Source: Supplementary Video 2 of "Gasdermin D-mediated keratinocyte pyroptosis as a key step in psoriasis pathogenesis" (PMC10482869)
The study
The authors ask whether and how epidermal keratinocytes die in psoriatic inflammation, and whether the pore-forming protein gasdermin D is involved. They use patient skin, mouse models of psoriasis-like dermatitis and cultured keratinocytes.

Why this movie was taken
It is part of the description of cultured cells under a psoriasis-like challenge. Primary human epidermal keratinocytes (HEKs) were treated with M5, a mix of IL-17A, IL-22, oncostatin M, TNF-α and IL-1α (10 ng/mL each). Propidium iodide (PI) was added to the medium 11.5 h after M5, and live cells were filmed on a DeltaVision Elite system. Grey is the transmitted-light image, showing cell shape; red is PI, a dye normally kept out by an intact plasma membrane, used here as a cell death marker. Single panel, after an opening text card; no untreated control is shown. Scale bar 50 µm. The frame interval and total duration are not given, and no clock is readable.

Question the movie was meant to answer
Does PI signal change in M5-treated keratinocytes over time, in which cells and where, and how does any change relate in time to cell shape?

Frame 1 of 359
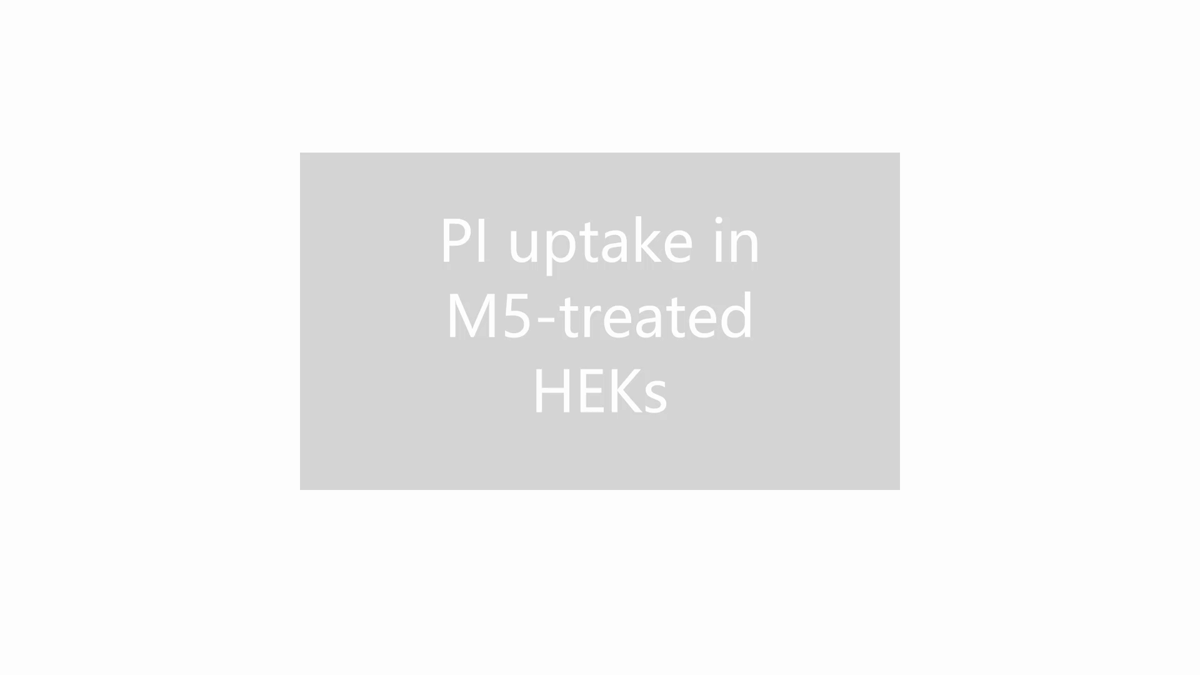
The system is a culture of primary human epidermal keratinocytes, the cells that build the skin's barrier and also act as immune sentinels. M5 imitates the cytokine environment of a psoriatic plaque: in other work, IL-17A, TNF-α and IL-1α drive NF-κB and MAPK signalling, while IL-22 and oncostatin M act largely through STAT3, and together they induce chemokines and antimicrobial peptides and disturb differentiation. Whether this inflammatory state also kills the keratinocytes is the open question.

PI tests the plasma membrane. An intact membrane excludes it; once the membrane is breached, PI enters, binds nucleic acids and brightens, mostly in the nucleus. Gasdermin D, when cleaved by inflammatory caspases, frees an N-terminal fragment that oligomerises into membrane pores, which can admit PI and, if not repaired, let the cell swell and lyse. PI alone cannot identify that route, because necroptosis, late apoptosis or mechanical damage also admit it, so the order of shape change and PI entry will matter.

No cells are visible yet: this frame is only the title card announcing PI uptake in M5-treated HEKs, so it says nothing about their present state. From the protocol, filming begins after at least 11.5 h of M5, so the cells' response should already be well under way, and early deaths may precede the recording.

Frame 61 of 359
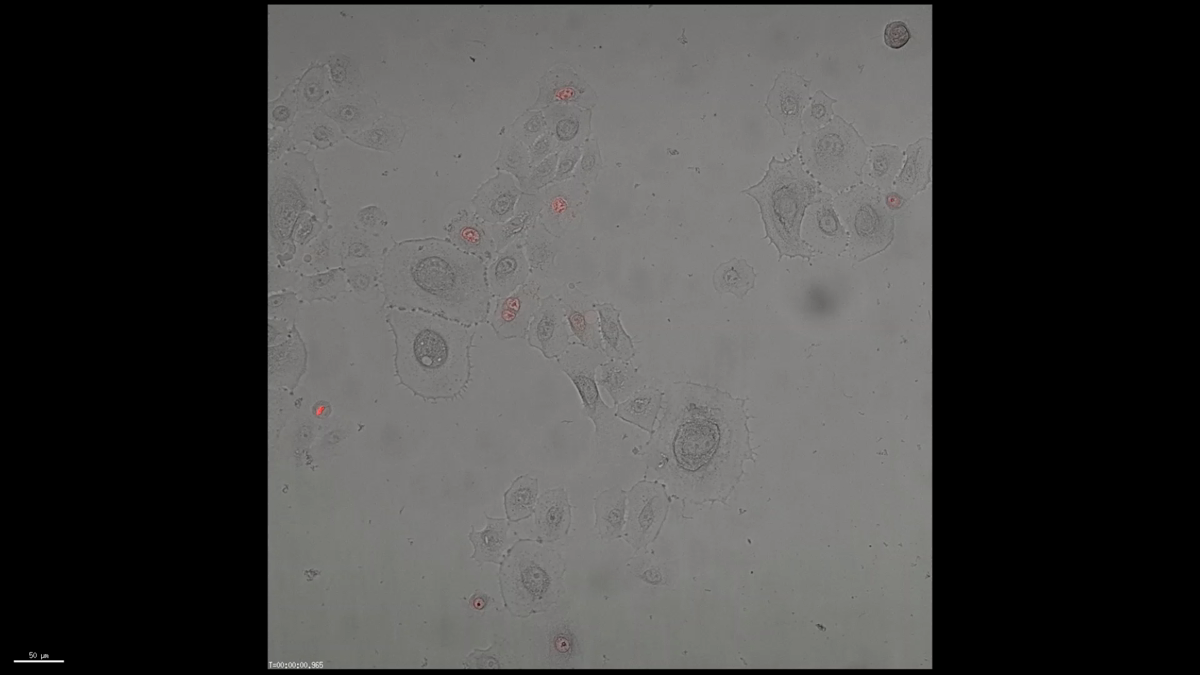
At the first visible time point (the clock appears to read about 1 s), the culture is already mixed: most keratinocytes still exclude PI, while about nine have lost membrane integrity. These breaches precede filming, so neither their timing nor their cause can be read here, and without an untreated control some could be background death.

The PI-positive cells have two forms. Several in the central colony remain spread and attached, with PI in patchy bright areas of the nucleus, probably nucleoli and dense chromatin. Their membranes apparently became permeable without complete rounding or fragmentation, which fits a pore or lytic route but does not prove gasdermin D. Others are small and compact with a concentrated PI spot, perhaps shrunken late-stage corpses.

The very large, flat cells, probably differentiating or senescent keratinocytes, exclude PI, as do most smaller neighbours joined to them by beaded borders. These intact cells are the ones to follow for new entry.

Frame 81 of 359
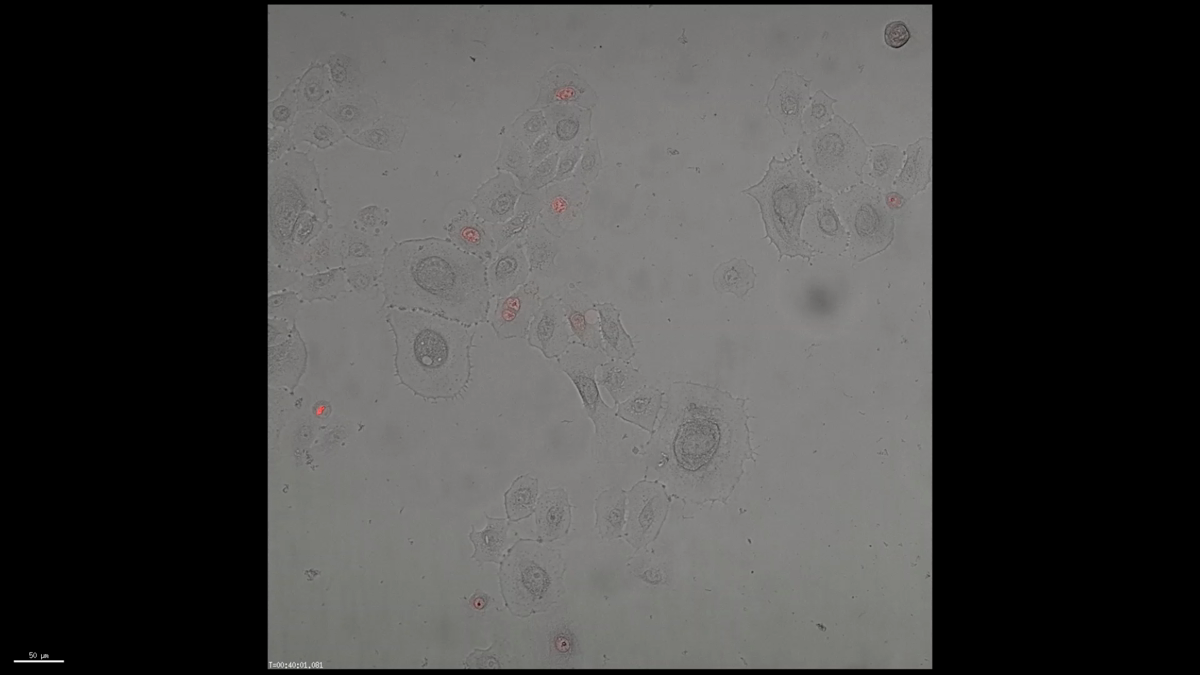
Over about 40 minutes by the on-screen clock, PI entry barely spreads, but two keratinocytes begin to bleb. The small spread cell in the left-hand colony shows several small, round droplets around its margin by 20 minutes, and by 40 minutes three similar ones stand around the flat cell beside the compact PI-bright corpse. The corpse-side cell has no visible PI and the colony cell only a bare trace at 40 minutes, so membrane is probably lifting from the cortex before enough dye enters to be seen. Such small blebs can be reversible, so neither cell can yet be counted as dying.

The earlier casualties change little. The same PI-positive keratinocytes stay positive and in place, and a very faint signal in another left-colony cell, present from the start, persists. In the central colony, a smooth, faintly PI-tinged balloon about 10 µm across remains beside the nucleus of a weakly positive cell. Ballooning on an attached cell is typical of lytic death, including pyroptosis, but also occurs in necroptosis and secondary necrosis.

The large flat cells and most neighbours still exclude the dye, and a permeable cell can persist as an attached corpse for at least this long.

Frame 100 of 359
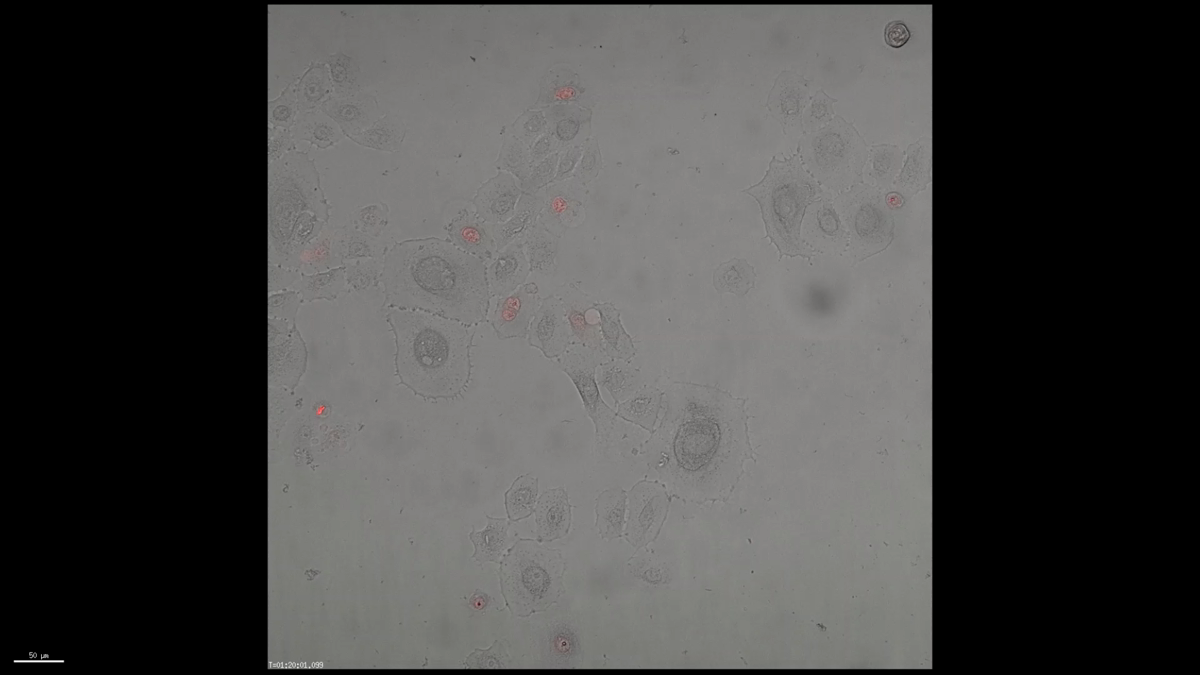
Membrane failure is now reaching keratinocytes that mostly excluded PI earlier. In the left-hand colony, the cell with the doubtful trace is clearly PI-positive: the signal is faint at about 60 minutes on the clock and nearly twice as strong by 80. The flat cell beside the compact corpse turns weakly positive by 60 minutes, after its marginal droplets had already appeared at 40; they now enlarge into ring-like blebs. In this cell, membrane lifting therefore precedes detectable PI, although an ion leak too small to stain the nucleus could come earlier still. Neither cell rounds up or breaks into apoptotic bodies first, as expected for a lytic route, but gasdermin D pores cannot be told from other leaks.

The older bubble grows from about 10 to 12 µm and sharpens, and a small bleb now stands at the edge of a neighbouring PI-positive cell. In these already leaky cells, swelling is therefore still advancing after PI entry. The large flat cells continue to exclude PI, so death remains sporadic among neighbours sharing the same cytokines.

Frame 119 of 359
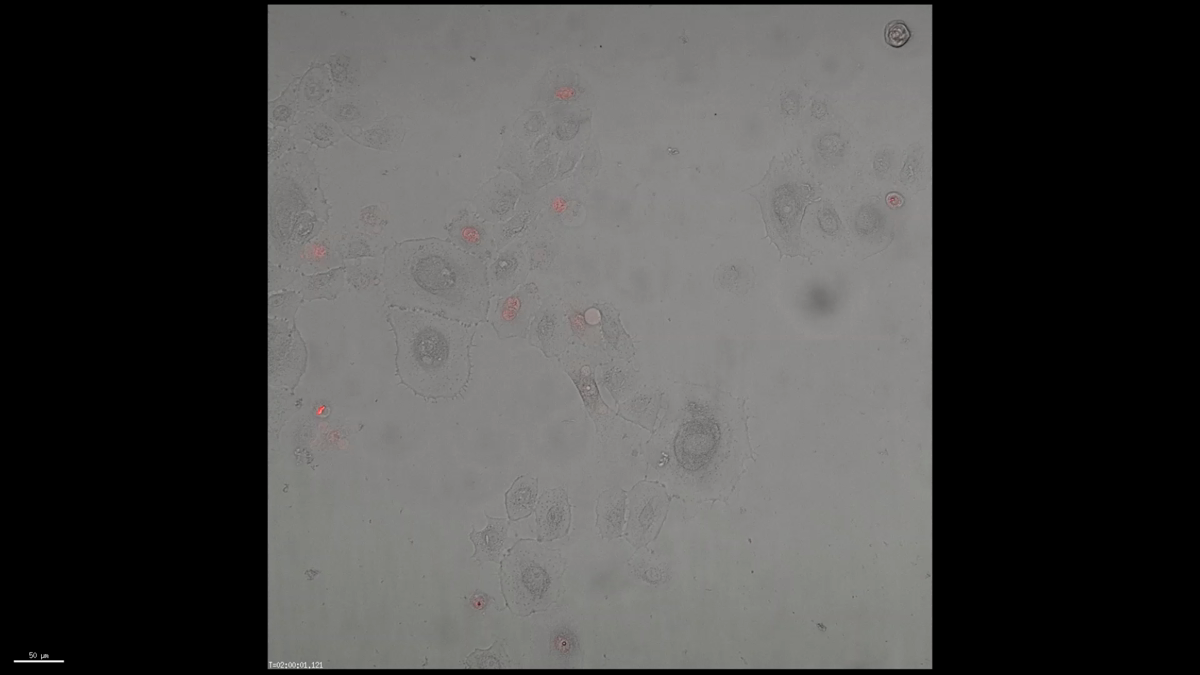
Lytic changes are continuing in the recently permeabilised keratinocytes and reaching new ones, over another 40 minutes by the clock (now about 2 h). The cell beside the compact corpse roughly triples its PI signal, and the blebs around it become smooth, PI-tinged balloons at the places where its first droplets stood. Ions and water probably keep entering through the leaky membrane, though necroptosis or another lytic route could do the same.

In the left-hand colony, PI in the newly positive cell first strengthens, then gathers into a smaller central patch, probably through nucleic-acid binding and nuclear shrinkage, although a slight focus shift may sharpen it. The small blebbing cell nearby gains a little more PI, and a cell below it shows its first bleb together with a faint trace. The spindle-shaped cell below the established balloon gains a trace of PI by 1 h 40 min and a small, slightly tinted rounded protrusion by 2 h, so it may be starting to fail.

The older balloon still enlarges slightly, to about 13 µm. The large flat cells exclude PI.

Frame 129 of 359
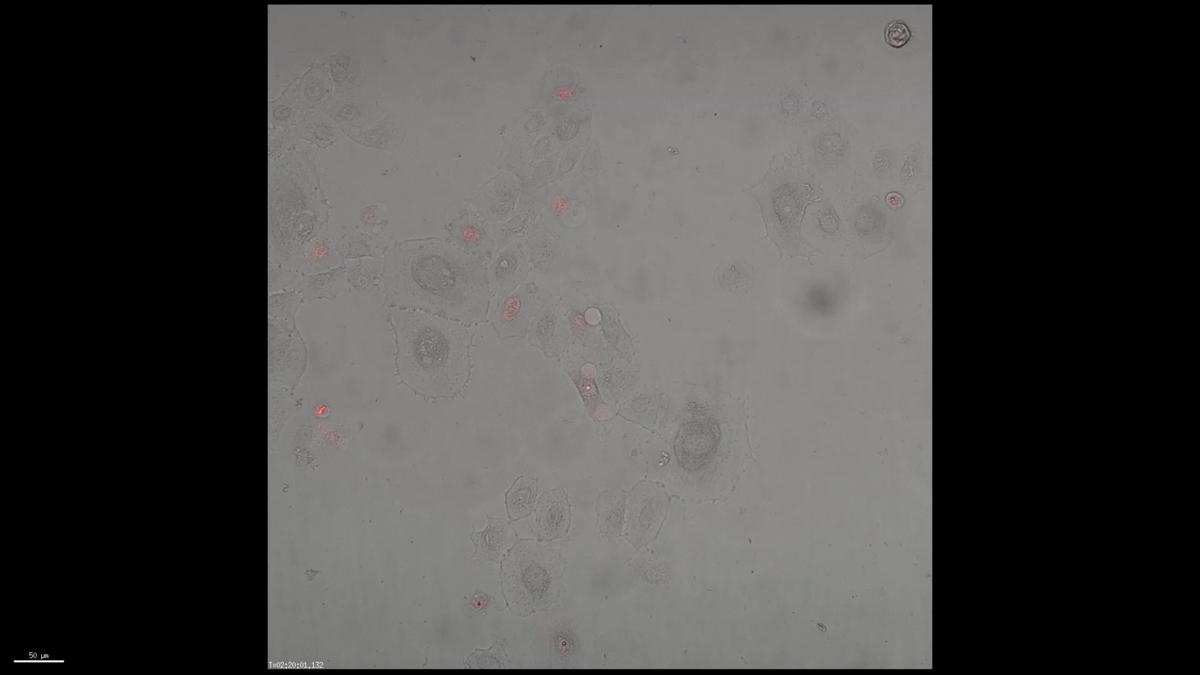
The spindle-shaped keratinocyte suspected earlier is now undergoing lytic failure. In about 20 minutes by the clock (now 2 h 20 min), its small protrusions enlarge into smooth, PI-tinged balloons at both ends, roughly 15 µm across, while the cell body stays narrow and attached. Water probably enters as ion balance is lost, and membrane lifts where its hold on the cortex is weakest. The balloons' PI may come from dye bound to cytoplasmic RNA that has flowed into them.

PI around its nucleus nearly triples over the same 20 minutes, so here ballooning and dye entry advance together, whereas blebs came first in the cell beside the compact corpse. Neither order identifies gasdermin D.

A different kind of cell also begins to fail: a dense, rounded cell lying apart from the right-hand group, round since the start, gains clear PI for the first time. Its rounding therefore preceded dye entry, unlike the attached cells.

In the left-hand colony, the small blebbing cell is now clearly positive. The oldest balloon is nearly unchanged, and the large flat cells still exclude PI.

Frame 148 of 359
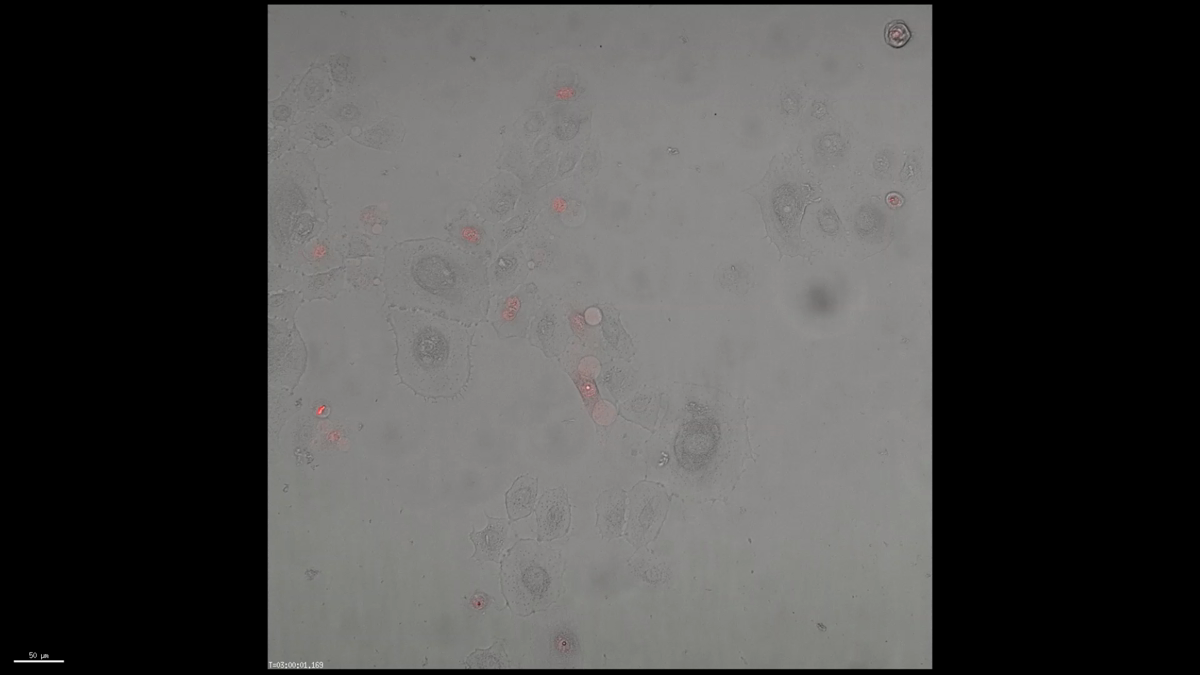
The spindle-shaped keratinocyte is moving from early leak to established lytic failure over 40 minutes by the clock (now 3 h). Its balloons grow steadily, the lower one from roughly 16 to 24 µm across, while PI around its nucleus doubles. Swelling and staining therefore rise together. Ion and water entry probably keeps inflating detached membrane, which still holds as a smooth envelope while small PI molecules pass; gasdermin D pores would allow this, but so would other lytic routes.

The dense, rounded cell apart from the right-hand group also gains PI steadily. In the left-hand colony, the small recently positive cell continues to brighten and its bleb grows. Two more cells, flanking the upper large flat cell, show very faint PI and small blebs; on the right-hand one the trace of dye, seen at 2 h, came before the bleb.

At a junction in the upper-left colony, a smooth bleb has grown to about 10 µm without PI in it or in the adjoining nuclei, so membrane can balloon there without a detectable dye leak.

The oldest balloon enlarges only slightly. The large flat cells still exclude PI.

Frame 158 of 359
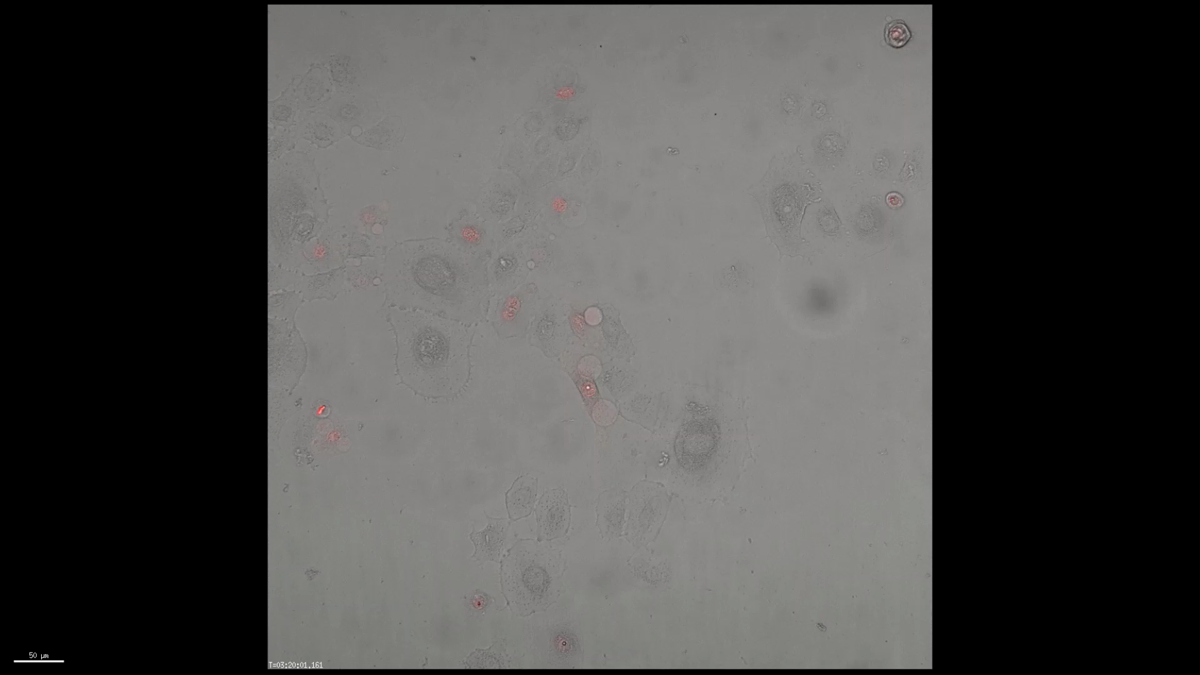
The spindle-shaped keratinocyte passes from rapid swelling to a slower phase over these 20 minutes by the clock (now 3 h 20 min). Its balloons enlarge only slightly after their earlier growth, and PI around the nucleus changes little, but the balloons lose about a third of their PI tint. Growth is too small to explain this by dilution alone, so their contents are probably degrading or leaking out, although the envelopes stay smooth and closed.

The dense, rounded cell apart from the right-hand group brightens further and now puts out small, clear blebs at its margin. Its dye entry came about an hour before visible blebbing, so the relation between leak and swelling differs from cell to cell.

The two suspected cells flanking the upper large flat cell keep their faint PI and small blebs. This persistence supports a real, slow leak; it does not distinguish gasdermin D pores from other lytic routes.

The small left-colony cell also brightens, but no cell newly becomes PI-positive, and the large flat cells still exclude it, so failure remains asynchronous.

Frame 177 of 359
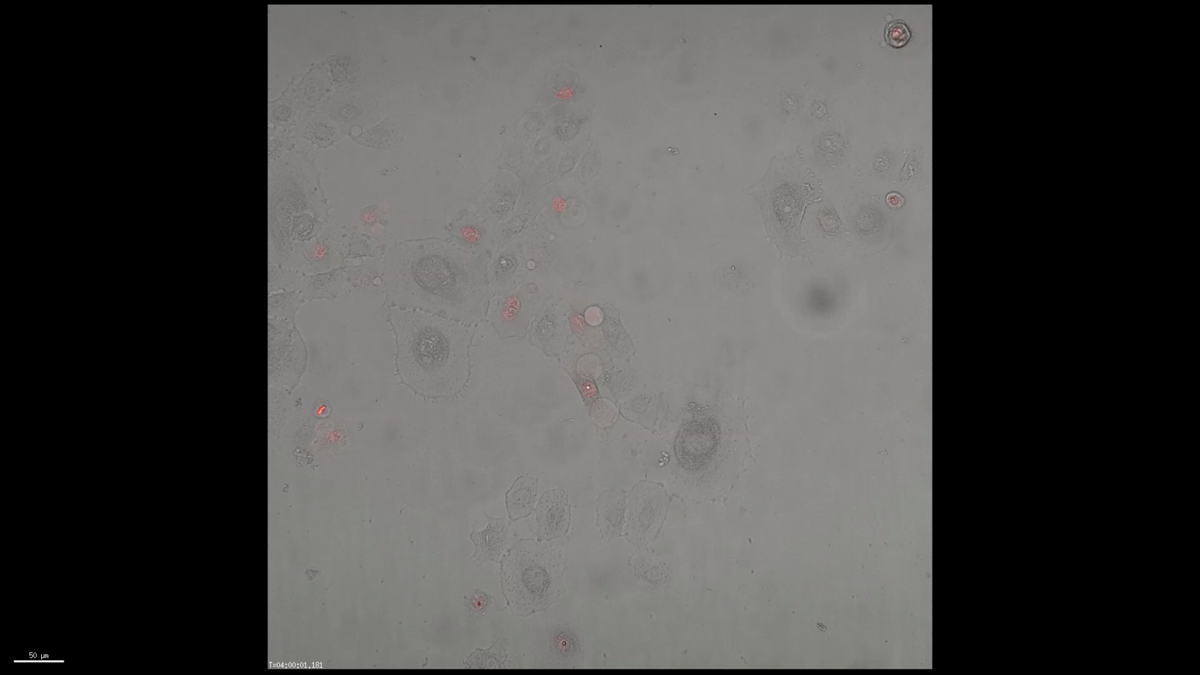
The right-hand group begins to fail in these 40 minutes by the clock (now 4 h). Its small spread cell, lying between two flatter neighbours, gains a weak, diffuse PI tint around its nucleus by 3 h 40 min and keeps it, without visible blebs. A small membrane leak probably precedes any shape change here.

The spindle-shaped cell moves into a late lytic state. Its balloons enlarge only slightly but lose nearly half of their remaining PI tint, and the nuclear signal also weakens while staying clearly positive. Other long-positive nuclei keep their brightness, so general bleaching or defocus is an unlikely cause; nucleic acids are probably degrading or leaking away. The smooth outlines persist, so collapse is not visible.

The oldest balloon is still growing, from about 15 to 17 µm, several hours after its cell leaked, so swelling can continue for a long time behind a closed envelope. The broad, pale balloon of a PI-positive cell in the upper central colony, visible since early in the recording, persists.

The two weakly positive cells flanking the upper large flat cell do not clearly gain PI. The large flat cells still exclude the dye.

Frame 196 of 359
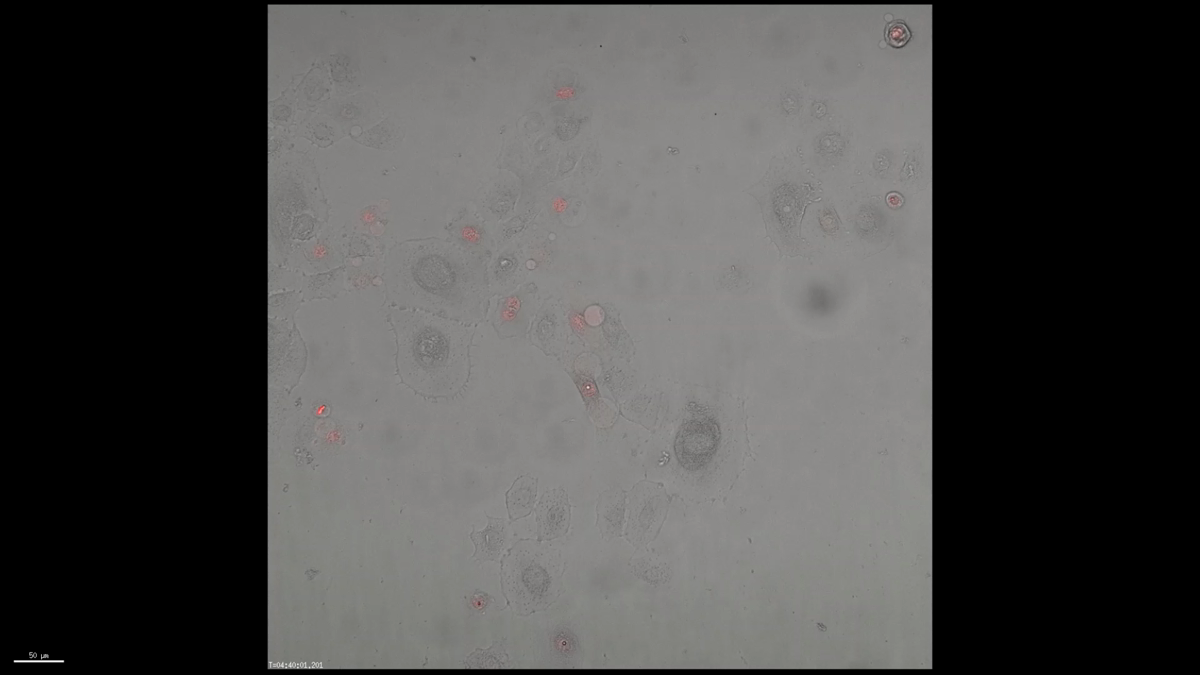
Membrane failure is deepening in slowly leaking keratinocytes over these 40 minutes by the clock (now 4 h 40 min). The small cell in the right-hand group becomes more PI-positive around its nucleus, still weakly and diffusely and still without blebs, so its earlier tint was a real, progressing leak.

The two cells flanking the upper large flat cell also gain some PI, one around its small blebs and the other as a patch beside its bleb. Their leak is therefore slow but progressing, not arrested.

The older casualties diverge. The cell with the oldest balloon gains nuclear PI while its balloon keeps enlarging to about 18 µm, so dye and water are both still entering it. The spindle cell instead loses more nuclear PI, and its balloons stay inflated but pale, probably as nucleic acids degrade or escape. A leaky cell can thus remain in an entry phase for hours or pass quickly to one of loss. The large flat cells still exclude PI.

